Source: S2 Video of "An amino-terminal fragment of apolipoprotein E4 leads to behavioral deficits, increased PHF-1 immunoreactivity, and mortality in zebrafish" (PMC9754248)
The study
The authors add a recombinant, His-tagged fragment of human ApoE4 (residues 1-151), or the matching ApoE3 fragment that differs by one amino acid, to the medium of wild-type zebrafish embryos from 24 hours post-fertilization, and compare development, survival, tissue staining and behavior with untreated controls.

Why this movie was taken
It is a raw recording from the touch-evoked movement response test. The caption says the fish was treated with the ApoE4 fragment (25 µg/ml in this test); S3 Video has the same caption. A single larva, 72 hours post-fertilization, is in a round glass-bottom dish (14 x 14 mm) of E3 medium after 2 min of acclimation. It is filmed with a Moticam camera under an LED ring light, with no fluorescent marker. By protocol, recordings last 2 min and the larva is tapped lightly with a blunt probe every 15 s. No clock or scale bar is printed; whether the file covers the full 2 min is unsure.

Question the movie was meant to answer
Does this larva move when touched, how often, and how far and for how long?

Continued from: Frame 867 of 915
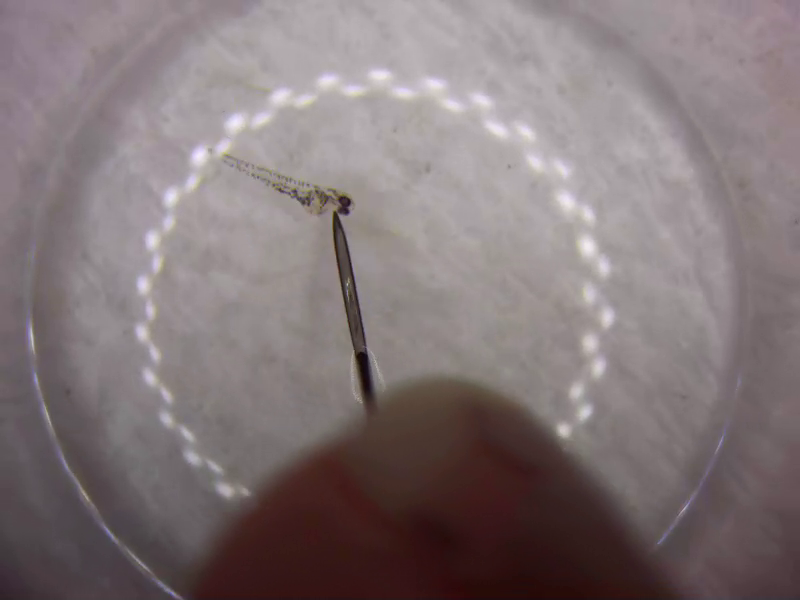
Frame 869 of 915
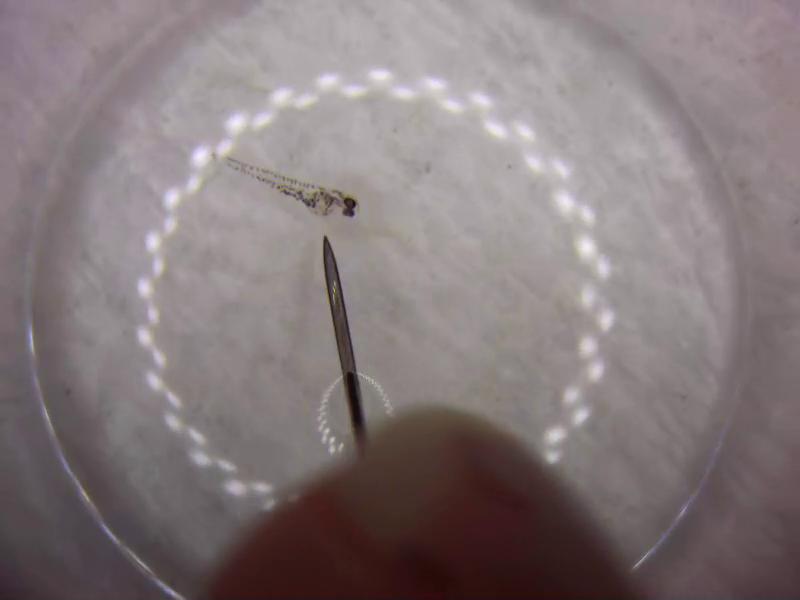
The larva is released from the head touch without making an escape swim. The probe tip backs away by roughly a fifth of a body length, while the larva stays close to where it was pushed, its trunk straight. The head shifts by only a few hundredths of a body length, slightly along the body axis, as the pressure comes off. Passive settling or water drawn by the probe would explain this. A weak twitch is possible, but there is no C-bend or travel.

If taps come roughly every 15 s, this interval adds about a fifth of a second, well beyond the normal latency of Mauthner-type escapes. A prompt response therefore very probably failed, unless a brief bend fell between frames; a late one is still just possible. No head touch in this movie has yet been followed by a swim, whereas two tail touches have. That could mean weaker trigeminal recruitment, or simply that head contacts were pushes of a less effective kind. Habituation seems unlikely at such long intervals, and the ApoE4 fragment cannot be implicated without controls.

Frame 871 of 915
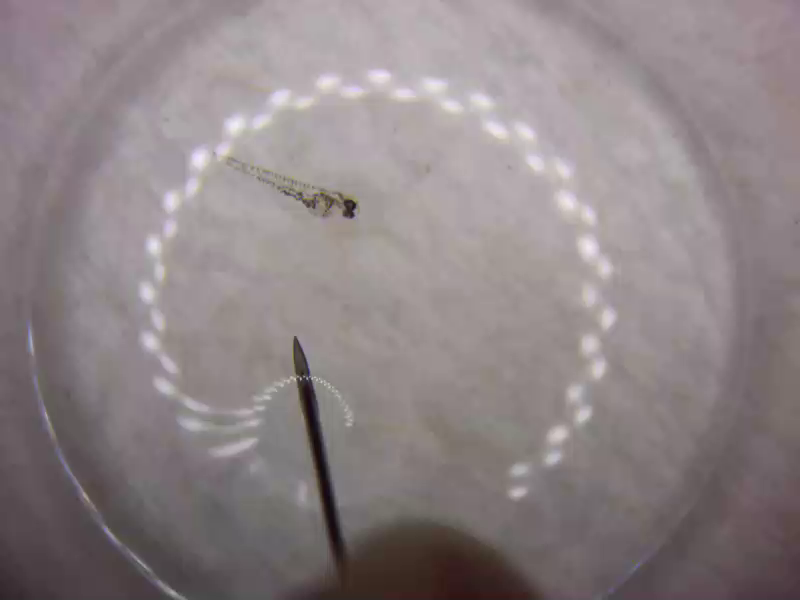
The larva stays silent as the probe withdraws, so the last head touch has still evoked no escape swim. The tip has pulled back to nearly one body length from the head, yet the head, yolk and tail tip keep the same place and angle and the trunk stays straight. If taps come roughly every 15 s, this adds about another fifth of a second, making even a late response from the trigeminal-to-Mauthner pathway less likely. A brief twitch between frames could still be missed.

The fast withdrawal should also have sent water past the head's lateral-line hair cells, without visible effect. It did not drag the larva either, unlike the previous head touch, when the snout stayed at the tip all the way. The difference suggests that the head had then caught on the probe rather than being pulled by flow alone, although the probe's speed and depth may also have differed. Whatever weakens the response to head contact, this movie cannot identify it.

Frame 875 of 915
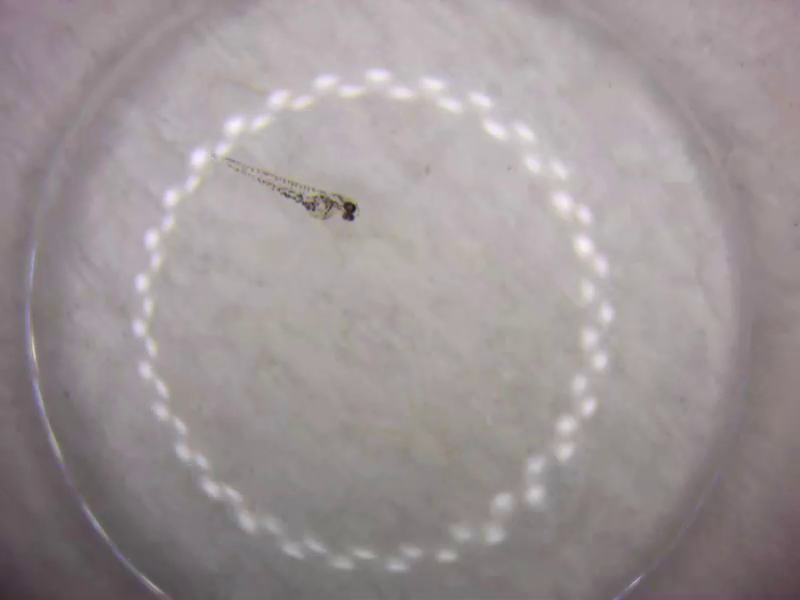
The larva still makes no escape swim as the probe leaves the water and then the view. Its head, yolk and tail tip keep essentially the same place and angle, and its trunk stays straight. If taps come roughly every 15 s, about a second or more has now passed since head contact. In normal larvae, a trigeminal-to-Mauthner escape would have started long before this, so the trial now counts as a failure to travel, although a brief twitch between frames could have been missed.

The water surface springs back as the probe leaves, which should have briefly stirred the lateral line and inner ear, again without visible effect.

The larva has now swum in two of six touch trials: two of three tail touches and none of three head touches. The failures come both before and after the swims, so steadily rising arousal does not explain the pattern well. Variable responding, differing contact or a weaker head-evoked route all fit, but without controls none points to the ApoE4 fragment.

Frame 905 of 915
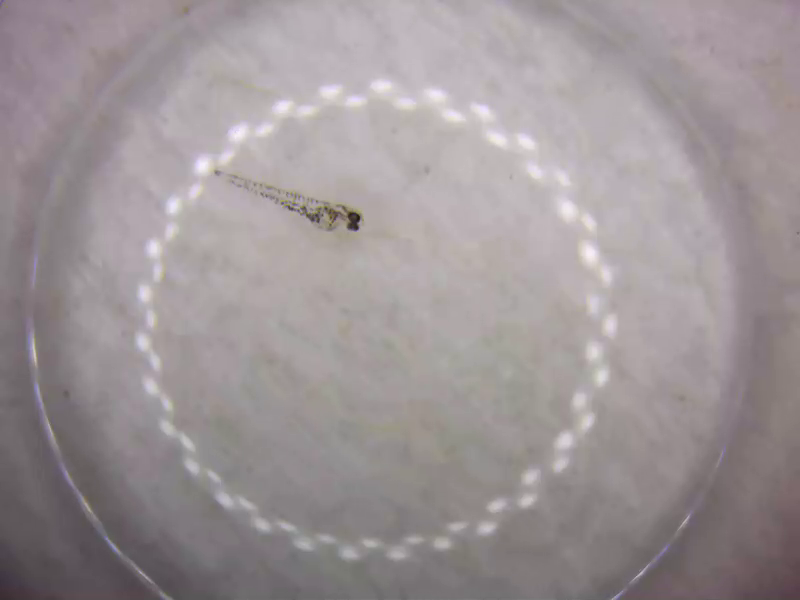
The larva remains at rest, so its last head touch ends without a visible escape swim. Early in this interval the whole body slides by a little under a tenth of its length and turns by only a few degrees, with the trunk straight. The dish floor beside it does not shift, so the movement is real rather than refraction. It comes as the water surface settles after the probe leaves, so passive drift explains it better than muscle contraction. Head, yolk and tail then stay still. If taps come roughly every 15 s, this adds a few seconds, far beyond the normal latency of a trigeminal-to-Mauthner escape, although a brief twitch could have been missed.

In answer to the test's question, this larva moves when touched, but inconsistently: two short bouts in six trials, both after tail touch, with travel of roughly one to 1.7 body lengths. Tail sensory, central and motor links can therefore all work, but no head touch was seen to recruit them. Whether the ApoE4 fragment contributes needs matched control larvae.

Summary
A normal 72-hour larva escapes touch when trigeminal (head) or Rohon-Beard (trunk and tail) neurons drive hindbrain and spinal circuits, and alternating trunk contractions produce a brief swim. This larva rested between touches, as is ordinary at this age. Touches came 116 to about 200 frames apart, so the 15 s spacing cannot be converted into one reliable frame rate.

- Frames 75-85: a tail push turned the body about 40 degrees without travel.
- Frames 255-261: a touch on the snout pushed the head about a fifth of a body length, without a swim.
- By frame 465: tail contact and a sideways push preceded a swim of about 1.7 body lengths.
- By frames 581-587: tail contact evoked a swim of about one body length, ending near the wall, with one tail bend visible.
- Frames 713-727: the larva was dragged by its head at the probe tip for about one and a half body lengths and stopped when released; no swim was seen.
- Frames 863-875: a firm head push moved the larva, which did not swim away. It was still resting at frame 905.

The tail touch-to-muscle pathway therefore works, but unreliably; a working head-evoked response was not shown.

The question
The movie answers this partly. The larva does move when touched: it swam in two of six trials, two of three tail touches and none of three head touches. Frames 461-467 and 579-587 show the swims. Displacement at frames 79-83, 255-259, 715-725 and 863-867 followed the probe and should not be counted as a response.

Travel was about one to 1.7 body lengths per bout, but the wall may have shortened both. Bouts looked brief. Exact duration, most bends and brief twitches cannot be measured at this sampling, and contact force is unknown. In the paper's untreated recording (S1 Video), one larva made swims of about three body lengths or more with visible tail bends after several touches, yet it too was pushed once without swimming. That contrast fits a weaker response here, but one larva per group cannot show that the ApoE4 fragment changed it.

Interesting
1. Tail touch evoked both swims, and three head touches evoked none. In wild-type larvae of 6-8 days, a water jet at the ear evoked escape bends in about 98% of trials and one at the tail evoked normal contralateral bends in 76% (PMC8503961), so failure at the head is the more surprising. The trigeminal route to the Mauthner cells may be weak here, or head contacts may have been ineffective pushes. In S3 Video, another treated larva did swim after probe contact at its head, so treatment does not always abolish this response. Confidence in the pattern is moderate; in its cause, low. Calibrated head and tail touches, high-speed filming and calcium imaging of sensory and Mauthner neurons, in treated and control larvae, would test this.

2. The larva often lay rolled partly onto its flank, and showed both eyes more clearly after its second swim (frames 587-593) and again after being released by the probe (frames 727-731). This could be ordinary rest before swim-bladder inflation, or weak inner-ear balance control. Confidence is low. Side-view filming, tilt-evoked eye movements and otolith inspection would help.

3. No swim visibly followed probe approach, entry or withdrawal without contact, which could mean weak lateral-line or visual drive, or simply weak stimuli. Confidence is low to moderate. Controlled water jets, looming shadows and hair-cell dye labelling could separate these.

